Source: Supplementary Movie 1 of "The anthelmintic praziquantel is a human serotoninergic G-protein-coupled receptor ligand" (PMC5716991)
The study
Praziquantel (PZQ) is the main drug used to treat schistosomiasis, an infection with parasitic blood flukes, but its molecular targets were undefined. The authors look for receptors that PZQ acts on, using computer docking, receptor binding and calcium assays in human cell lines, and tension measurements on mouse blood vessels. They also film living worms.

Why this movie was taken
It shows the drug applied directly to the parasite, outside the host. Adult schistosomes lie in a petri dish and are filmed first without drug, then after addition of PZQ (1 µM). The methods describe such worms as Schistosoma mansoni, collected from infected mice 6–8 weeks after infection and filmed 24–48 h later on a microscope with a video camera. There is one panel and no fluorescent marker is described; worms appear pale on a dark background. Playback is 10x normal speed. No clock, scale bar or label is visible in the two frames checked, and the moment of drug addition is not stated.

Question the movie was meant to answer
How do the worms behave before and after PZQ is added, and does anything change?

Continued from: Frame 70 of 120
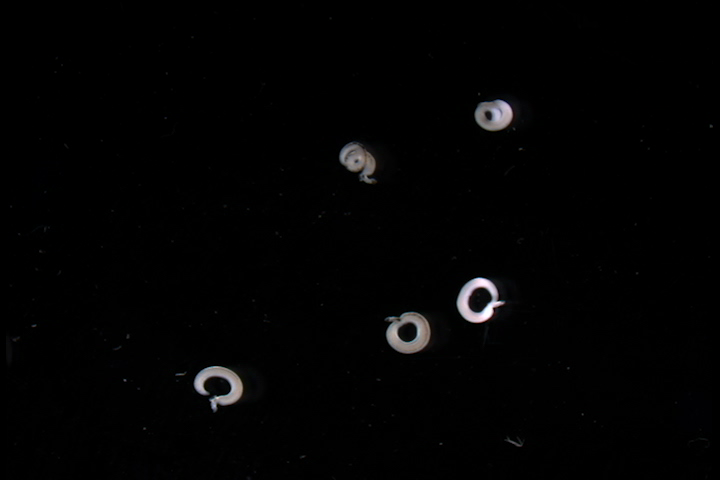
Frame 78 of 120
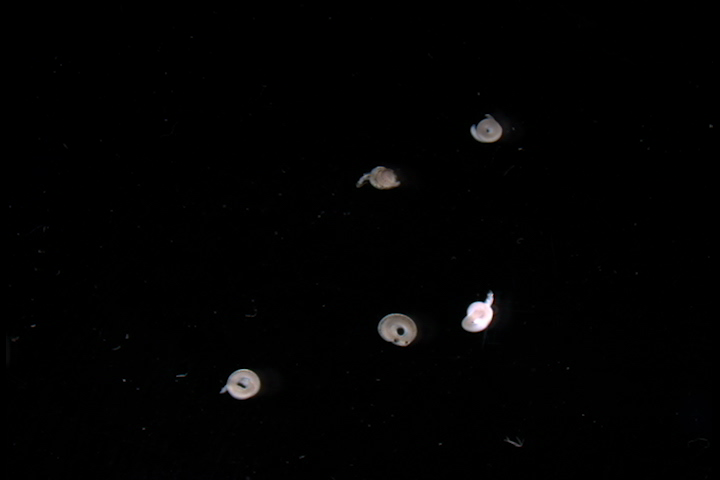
The contracture winds the trunks tighter, and no worm releases. Inner-side longitudinal muscle is probably still shortening while the outer side fails to restore balance. The far-right worm changes most: its ring shrinks within a few frames, its hole fills as the trunk winds over itself, and it becomes a compact coil. The lower-left worm closes its gap and then overlaps its ends, overtaking the lower-middle worm, whose hole narrows but stays open. That confirms slower onset rather than resistance. The two upper worms, already spirals, pack further and turn over, so their smaller outlines partly reflect a changed view and cannot show further shortening.

The heads of the upper-left and far-right worms now project further, which may mean that head muscle is less contracted, or only that the coil has turned beneath them. The coils shift across the dish as they wind, so their suckers give no effective hold. This lasting, shared response further favours PZQ over a handling startle, without excluding solvent.

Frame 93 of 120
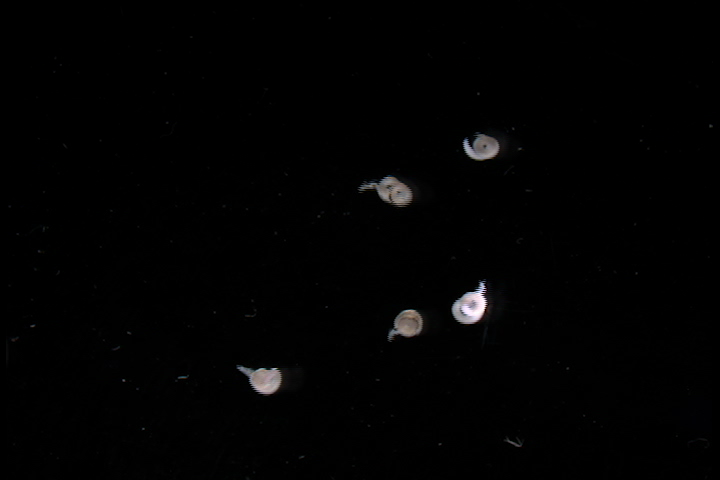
The contracture holds in all five worms and completes its spread: the lower-middle worm, the last with an open ring, fills its hole as the trunk winds over itself into a compact coil. Its narrow head then slides out and keeps projecting, so all the trunks are now balled up while most heads still stick out. That suggests weaker contraction at the front, although coil rotation can also uncover a head. A simple lack of muscle there would be surprising, because in larvae of other flukes extra muscle groups are concentrated around and in front of the ventral sucker (PMC4571110).

The lower-left worm winds into an overlapping knot, while the upper-left and far-right coils turn to show new faces. The upper-right worm's free end separates slightly from its coil, but the trunk does not lengthen, so this is not recovery.

The coils drift slowly inward toward one another, more like passive transport in the medium than crawling, which fits failed sucker attachment. Continued contracture without release favours a lasting PZQ effect, with solvent still uncontrolled.

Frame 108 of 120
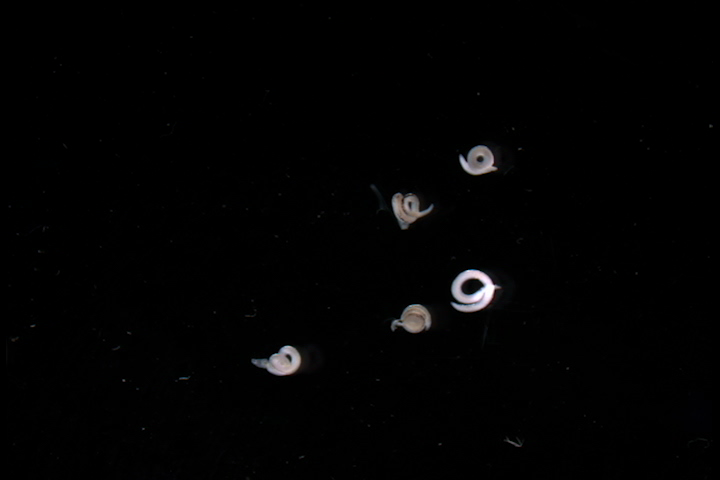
The contracture remains, but its tightest coiling now partly loosens. The far-right worm changes most: its packed coil opens from the centre into a ring that steadily widens, with a blunt end swinging free. The lower-left worm opens a loop inside its knot, and the upper-left worm unwraps a tapered end from its coil. The upper-right worm opens only slightly, while the lower-middle worm frees one end but keeps its hole closed. My reading of a one-way winding was therefore too strong.

Longitudinal muscle on the inner side may be tiring, or outer-side muscle may be catching up, so bending eases even if overall tone stays high. The loosening is slow, without bend-and-release strokes, and no worm regains its long, wavy form, so normal motor control has not returned.

A faint, translucent strand folds away from beside the upper-left worm's projecting end and gradually parts from it, while a pale end remains on the coil. It could be trapped debris, regurgitated material or sloughed surface, which the movie cannot tell apart; in other work PZQ also damages the tegument (PMC6901322). The head itself was therefore probably real. Inward drift continues without evident anchorage.

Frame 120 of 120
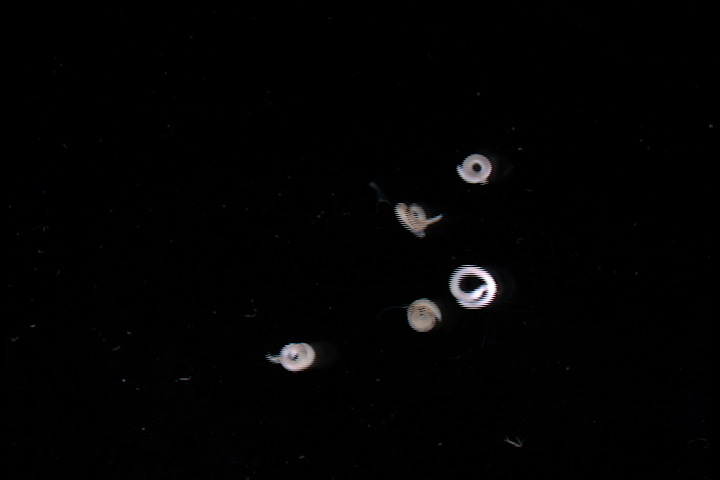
The contracture persists to the end of the movie, and the coils change in different directions rather than all tightening. The lower-left worm winds its knot into a flat, round coil with a small central hole, and the lower-middle worm's projecting end shortens and disappears against its coil. By contrast, the far-right ring stays open and widens a little more, while its outer end folds along the ring and another end turns into the centre. The upper-right worm draws its free end closer to its ring, yet its central hole also widens. The upper-left coil mainly tilts toward edge-on, its tapered end still out, and the pale strand beside it moves further away.

Inner-side muscle may therefore be easing in some worms while it still winds others: bending tone probably varies on top of sustained shortening, although coil rotation may contribute. The movements remain slow and differ among worms, without bend-and-release strokes. No worm regains its long form or visible anchorage, so the movie shows no recovery. That fits lasting PZQ action on neuromuscular control, but it cannot identify the receptor or exclude a solvent effect.

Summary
An adult schistosome moves by balancing circular muscle, which thins and lengthens the body, against longitudinal muscle, which shortens or bends it. From frame 1 to about 51, five worms did this independently. They flicked, folded and re-extended, often around a nearly fixed head end, probably held by a sucker. Most shortenings were by a third or less, but the upper-right worm shrank to less than half of its reach (frames 33–38), then re-lengthened in part (frame 50). At about frames 51–52 a pipette tip enters and the worms, still long, are suddenly displaced. Debris stays in place, so this is very probably the same dish and the same worms. At frame 53 they are coiled but still slender; by frame 57 all five are about half their former average length and a third thicker. Their arcs tighten by frame 63, become rings and spirals by 70–78, and are compact coils by 93. Several loosen by 108; by 120 some wind tighter while the far-right ring stays open. Longitudinal muscle has probably stayed contracted, as PZQ-raised calcium would predict. No worm regains its long form, and none appears anchored while the coils drift.

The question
Yes, behaviour changes sharply. Before the pipette enters, the worms are active, act separately and can re-lengthen after contracting (frames 1–51; 25 and 50 are good examples). Afterwards all five shorten together, coil, and do not recover (frames 57–120; compare 63 and 120). Depth of shortening alone is not the difference, since one worm was briefly as short before; what is new is that it is shared and lasts. The movie answers clearly that lasting contracture replaces normal movement, but only partly that PZQ causes it. The pipette probably marks drug addition, but footage may be skipped there, individuals cannot be matched, and no solvent control is shown. Calcium and receptors are not measured, so the movie leaves the target open, as it does recovery after washout. Later work found that PZQ opens a calcium-permeable schistosome channel, TRPM_PZQ (PMC6901322).

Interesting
First, the shortened worms all curl, so one side overpowers the other. Either side could have stronger muscle or greater drug sensitivity. The curling is certain; which side is inner is not. Close-up filming with dorsal and ventral sides identified, plus actin staining and calcium imaging, would test this.

Second, narrow head ends jut from several coils (frames 63–93), suggesting that muscle there contracts less. I am moderately sure, because coil rotation and a translucent strand confuse some later views. Comparing calcium and tension in isolated head and trunk pieces would test it.

Third, bending and shortening separate: the worms coil while still slender (frame 53), are short open arcs by 57, recoil, and later loosen in part without lengthening. Perhaps the first coiling answers the pipette's jet and the later one the drug, or bending tone varies through residual nerve activity or muscle fatigue. I am fairly sure of the sequence but unsure of its cause. Gentle drug exchange, with vehicle controls and nerve blockers, would separate these.

